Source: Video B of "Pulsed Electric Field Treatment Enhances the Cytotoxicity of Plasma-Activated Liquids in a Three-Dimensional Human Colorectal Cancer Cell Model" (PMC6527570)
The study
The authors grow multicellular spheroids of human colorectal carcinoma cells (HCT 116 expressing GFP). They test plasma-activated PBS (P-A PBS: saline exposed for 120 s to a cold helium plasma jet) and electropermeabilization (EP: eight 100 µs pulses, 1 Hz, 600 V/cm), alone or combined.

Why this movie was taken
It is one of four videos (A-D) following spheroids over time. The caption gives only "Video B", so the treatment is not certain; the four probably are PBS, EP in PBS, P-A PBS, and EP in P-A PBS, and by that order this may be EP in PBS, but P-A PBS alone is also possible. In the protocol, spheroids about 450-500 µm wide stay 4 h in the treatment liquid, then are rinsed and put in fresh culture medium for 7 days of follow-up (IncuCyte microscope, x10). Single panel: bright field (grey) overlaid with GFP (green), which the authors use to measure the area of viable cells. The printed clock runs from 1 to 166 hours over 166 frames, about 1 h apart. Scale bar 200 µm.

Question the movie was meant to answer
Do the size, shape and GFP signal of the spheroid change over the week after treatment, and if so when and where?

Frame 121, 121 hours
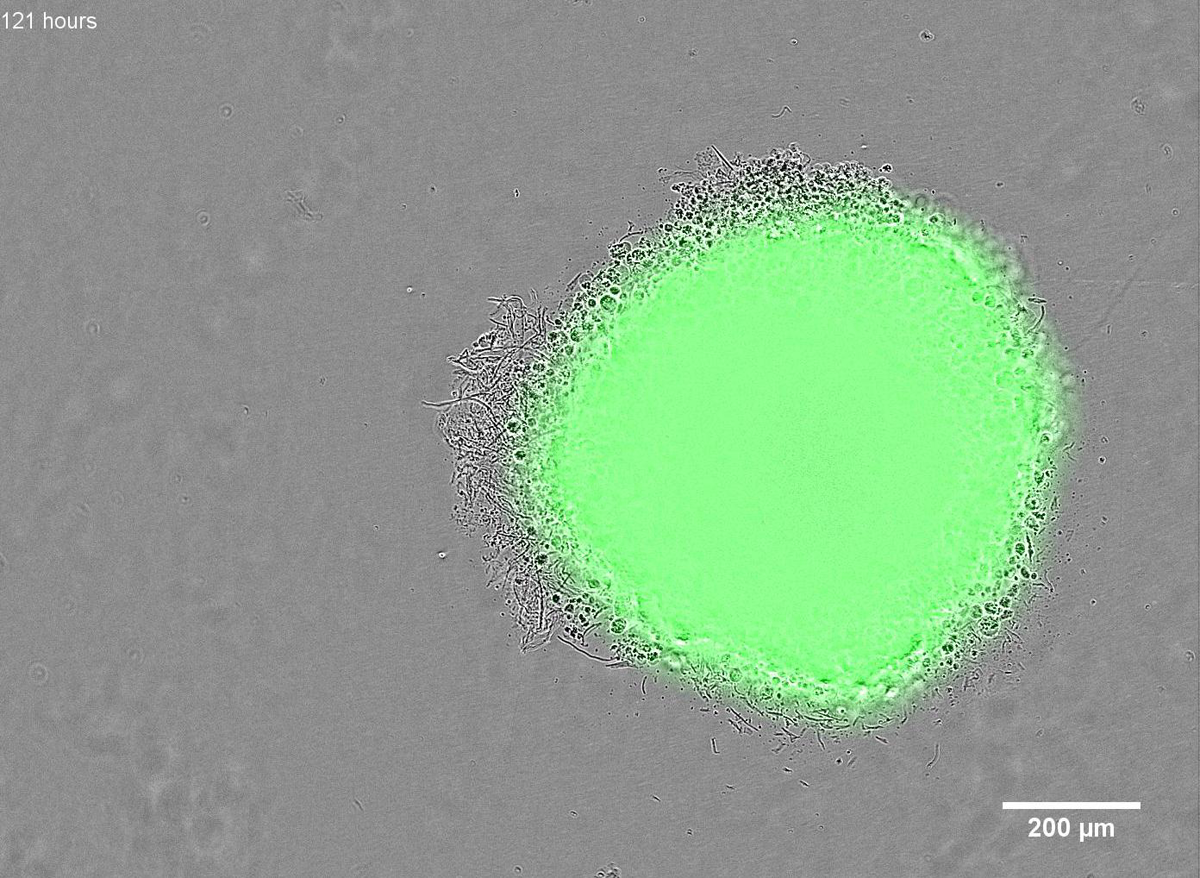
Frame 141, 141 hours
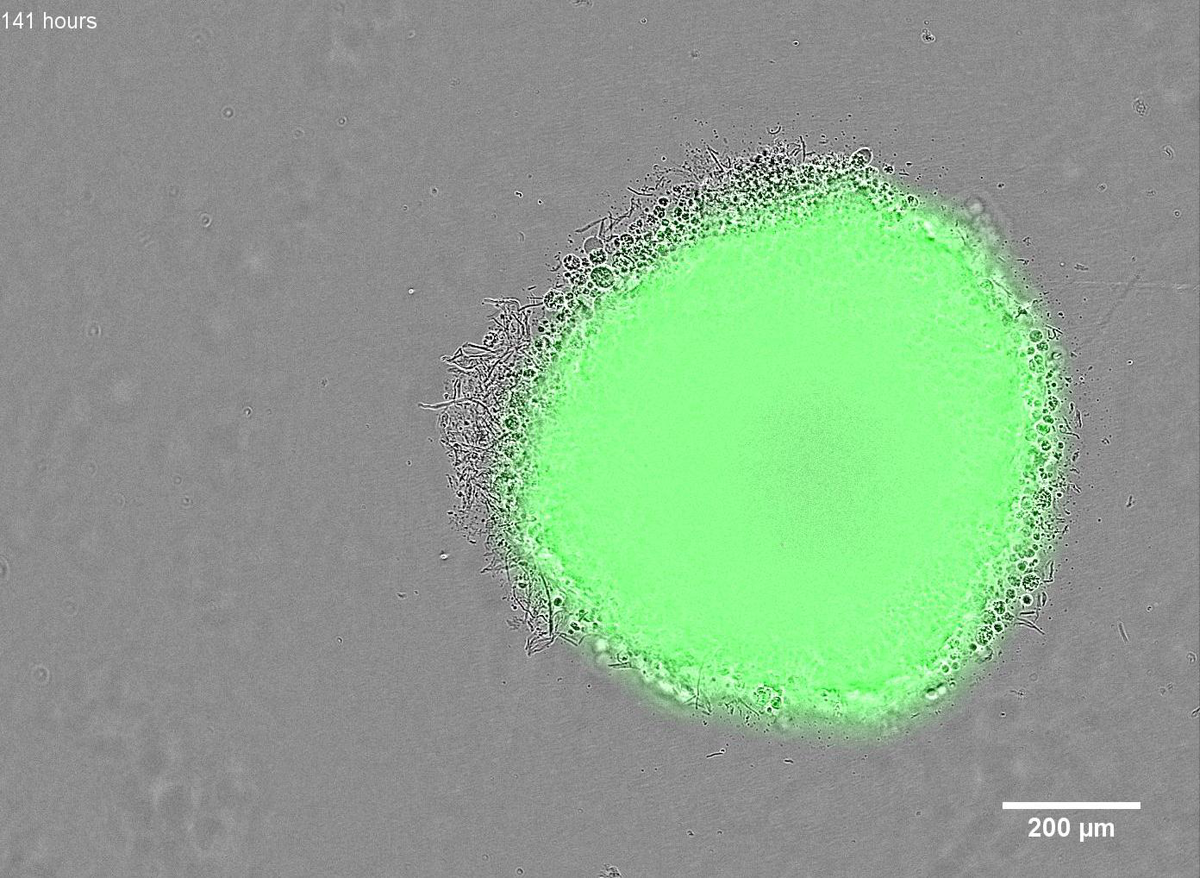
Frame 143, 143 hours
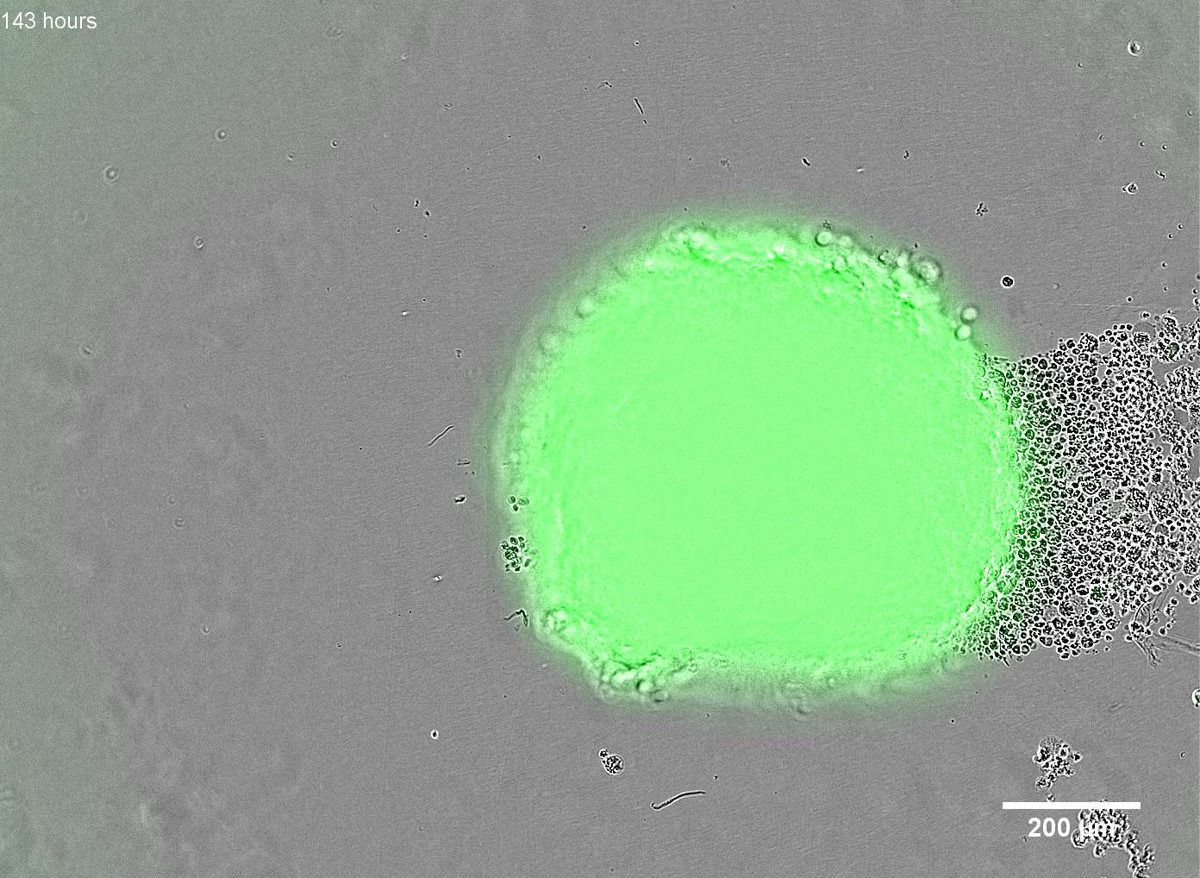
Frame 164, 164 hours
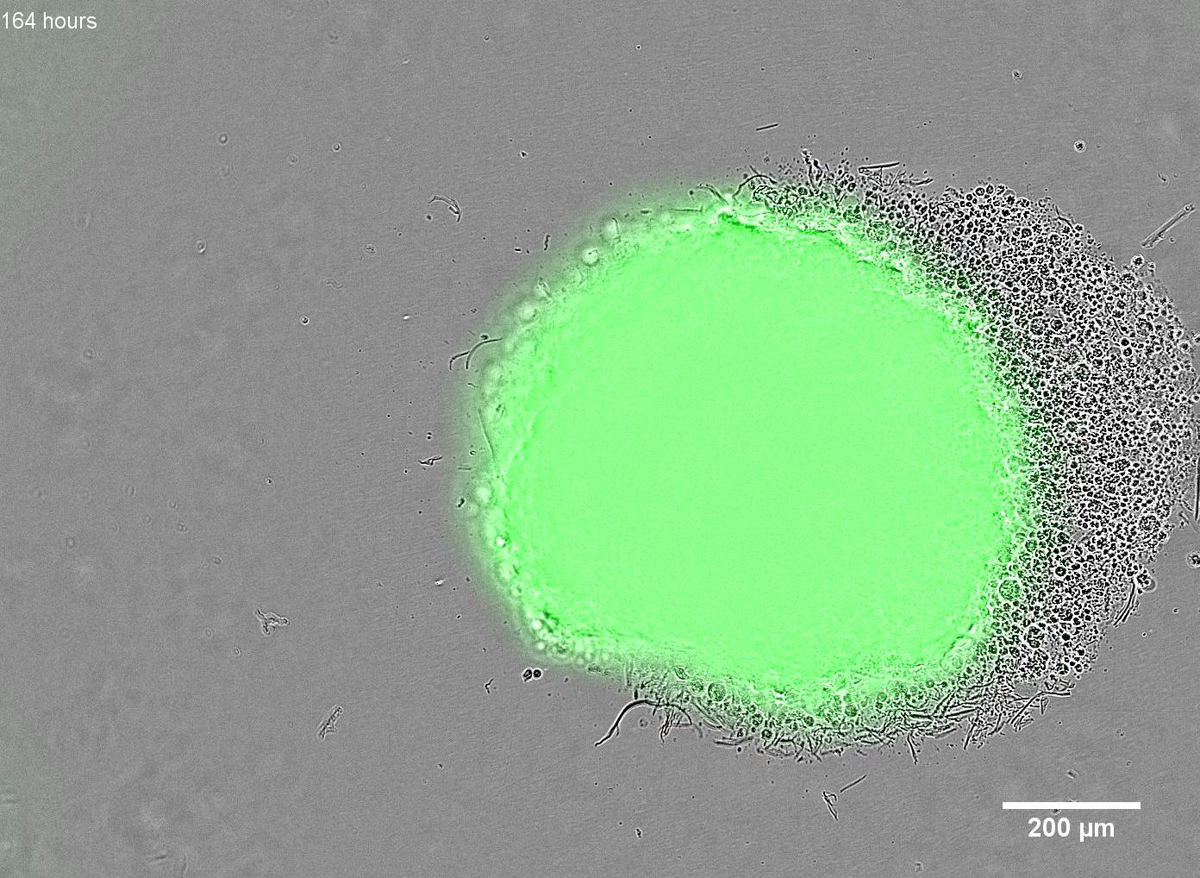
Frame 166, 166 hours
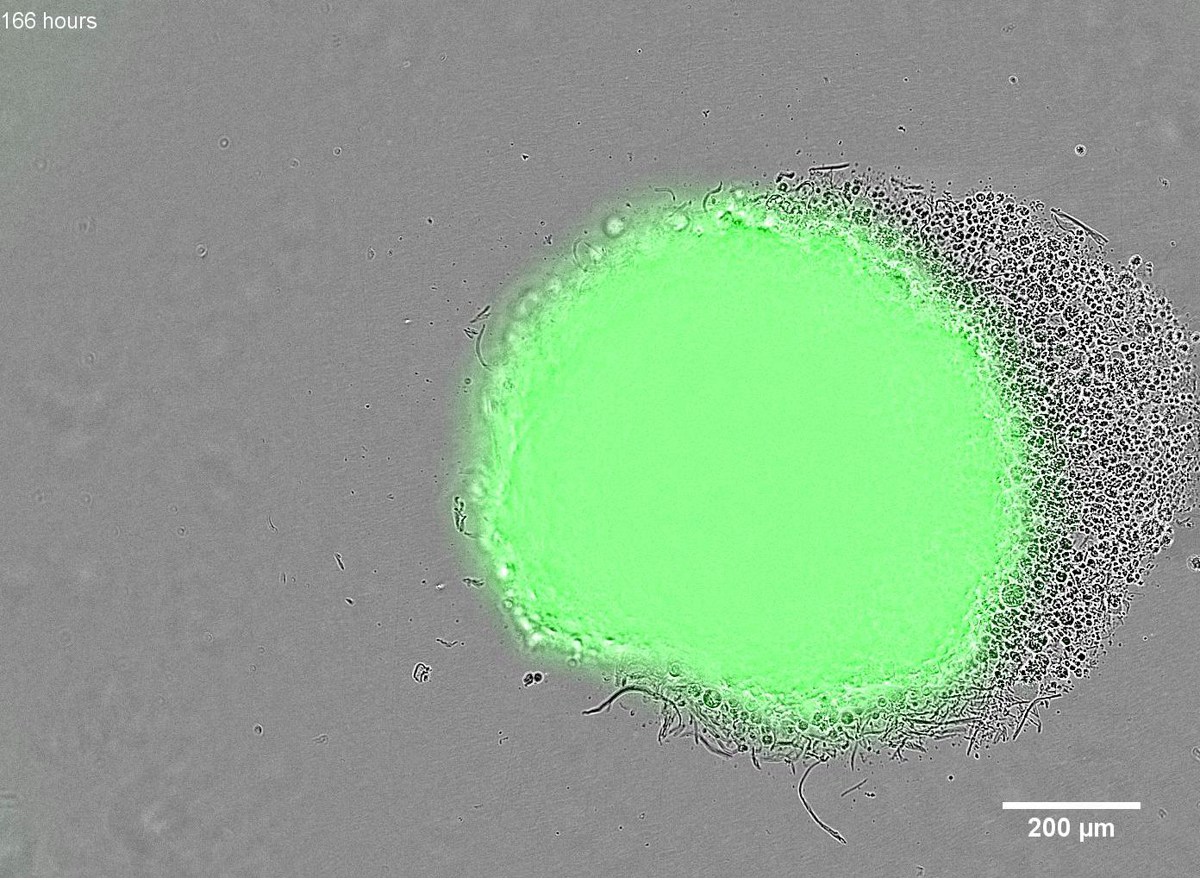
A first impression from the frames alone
The disturbance at 142 h may have turned the spheroid on its side, revealing a flattened base. Seen: at 141 h the body is broadly round to polygonal, about 810 by 800 µm. At 142 h it is dome-shaped, about 770 by 710 µm, with a straight edge several hundred µm long. The straight edge and its corner are only partly softened by 166 h. Inference: a spheroid resting on a floor for days can flatten where it touches, and a roll would show that facet in profile. The body would then be thinner than its usual projection, so volumes computed from GFP area as a sphere would be too high. The slow rounding would also suggest tissue that relaxes over more than a day. Tearing away of attached cells could also leave a flat face.

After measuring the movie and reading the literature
Medium change probably tipped one flattened tumour spheroid
In one filmed ball of colon cancer cells, the outline lost 9% of its area and gained a straight edge within the hour when its medium was renewed, most simply because it was tipped over and seen from a narrower side, although the turn itself was not filmed.

The decisive tests, a landmark followed through the turn or a side view, cannot be made: frames are an hour apart and each is one projection. What follows concerns one spheroid and one event; none of the three other movies repeats it.

A tumour spheroid filmed from below gives only its shadow. This HCT 116 spheroid, electropulsed in PBS according to the supplement, grew smoothly for almost six days. Between frames 141 and 142 its outline area fell 9.2% and its narrowest width fell from 742 to 673 µm, against hourly SDs of 0.66% and 0.63%. That change is seen and real.

The timing points to handling. Background fluorescence jumps at 142 h in all three movies measured and debris moves in all four. Methods put the added medium at 4 days, earlier than the jump seen here.

Focus is not the cause, since the narrow shape persists when the floor is again in focus. In-plane rotation cannot change the minimum width. General shrinkage does not fit a constant x width (769 to 770 µm). Loss of one side should leave the other outline recognisable, yet at most 56-59% fits, against 84-94% in controls. A tip about a horizontal axis fits best, and a central GFP dip vanishes at the same moment. I put reorientation at 75% and one-sided tissue loss at about 15%.

That the straight edge is the old base is less secure, about 40%. A GFP-poor rim lies inside it in frame 142, but at mid-facet in frame 144 it is no wider than elsewhere, and spheroid A has wide rims too. With focus matched, the facet is barely longer than runs present before (213 vs 236 µm). Spheroid A also shifted its outline (81% match, then 68%) without losing area, so flattening is not shown as general.

Slow rounding is not supported: the straight run shortens (322 to 215 µm), but the aspect ratio stays at 0.866-0.873 for 24 h.

If the height before was about 669 µm, a sphere computed from the area would overstate volume by roughly 12% (inference). The paper plots area, so here the effect is a 9% step in one curve. Figure 3A day 7 seems to show the tipped pose without comment.

The nearest opened paper already reports that medium change revealed oblate aggregates in ULA plates (PMC9394479). What remains new is a single time-lapse case.

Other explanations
R1. Tissue lost from one side, with no roll (about 15%). For: area loss, flat face, loose cells moved, and any fragment could have been removed with the medium. Against: the rest of the outline should still match, but at most 56-59% does; the central dip also goes; no GFP-positive fragment was noticed (not searched systematically). R2. Roll plus loss of some loose cells: included in the 75%. R3. Focus change only (<2%): frames 143 and 145, at floor focus, stay narrow. R4. In-plane rotation only (<3%): minimum caliper width is rotation-invariant and fell 9.4%. R5. Shrinkage in new medium (about 3-5%): x width constant; A, given medium at the same frame, changed -0.6%, though A had a different treatment. R6. Given a roll, the straight edge is an old side or top facet rather than the base (nearly even odds): the body was already polygonal with straight runs of 213-264 µm. R7. The dip vanished because dead cells beneath were washed off: can explain the dip, not the width.

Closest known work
Nearest: PMC9394479 (opened). Breast cell aggregates in ULA plates look spherical from above, but when manipulated to change medium their oblate shape became clear; sections showed ellipsoid or discoid forms. Same: handling at medium change reveals flattening hidden from above. Differs: breast lines, no time lapse of the event. Left as new: one HCT 116 example in time lapse, with the area step measured and the aspect ratio followed for 24 h. PMC6127169 (opened): a single projection may not tell oblate from prolate spheroids; theory of oxygen, no tipping. PMC5122899 (opened): approximates incompletely imaged spheroids as ellipsoids of revolution; no tipping in the passages read. PMC11327450 (queried): no matching passage. PMC4909318 and PMC9468677: search results only, not opened.

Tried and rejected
Focus artefact, in-plane rotation and mirror flip rejected. Rounding: the fixed-direction y width (672 to 759 µm) suggested it, but the rotation-free aspect ratio is flat, so slow relaxation toward a sphere is dropped. Facet length alone is weak once focus is matched (213 vs 236 µm). Rim width as a marker of the old base: suggestive in 142, not clear at mid-facet in 144, not discriminating in floor-focus frames, and wide rims occur in A. A check gave no output and was redone as a check. Searches 22, 23, 29 and 30 gave little or nothing relevant.

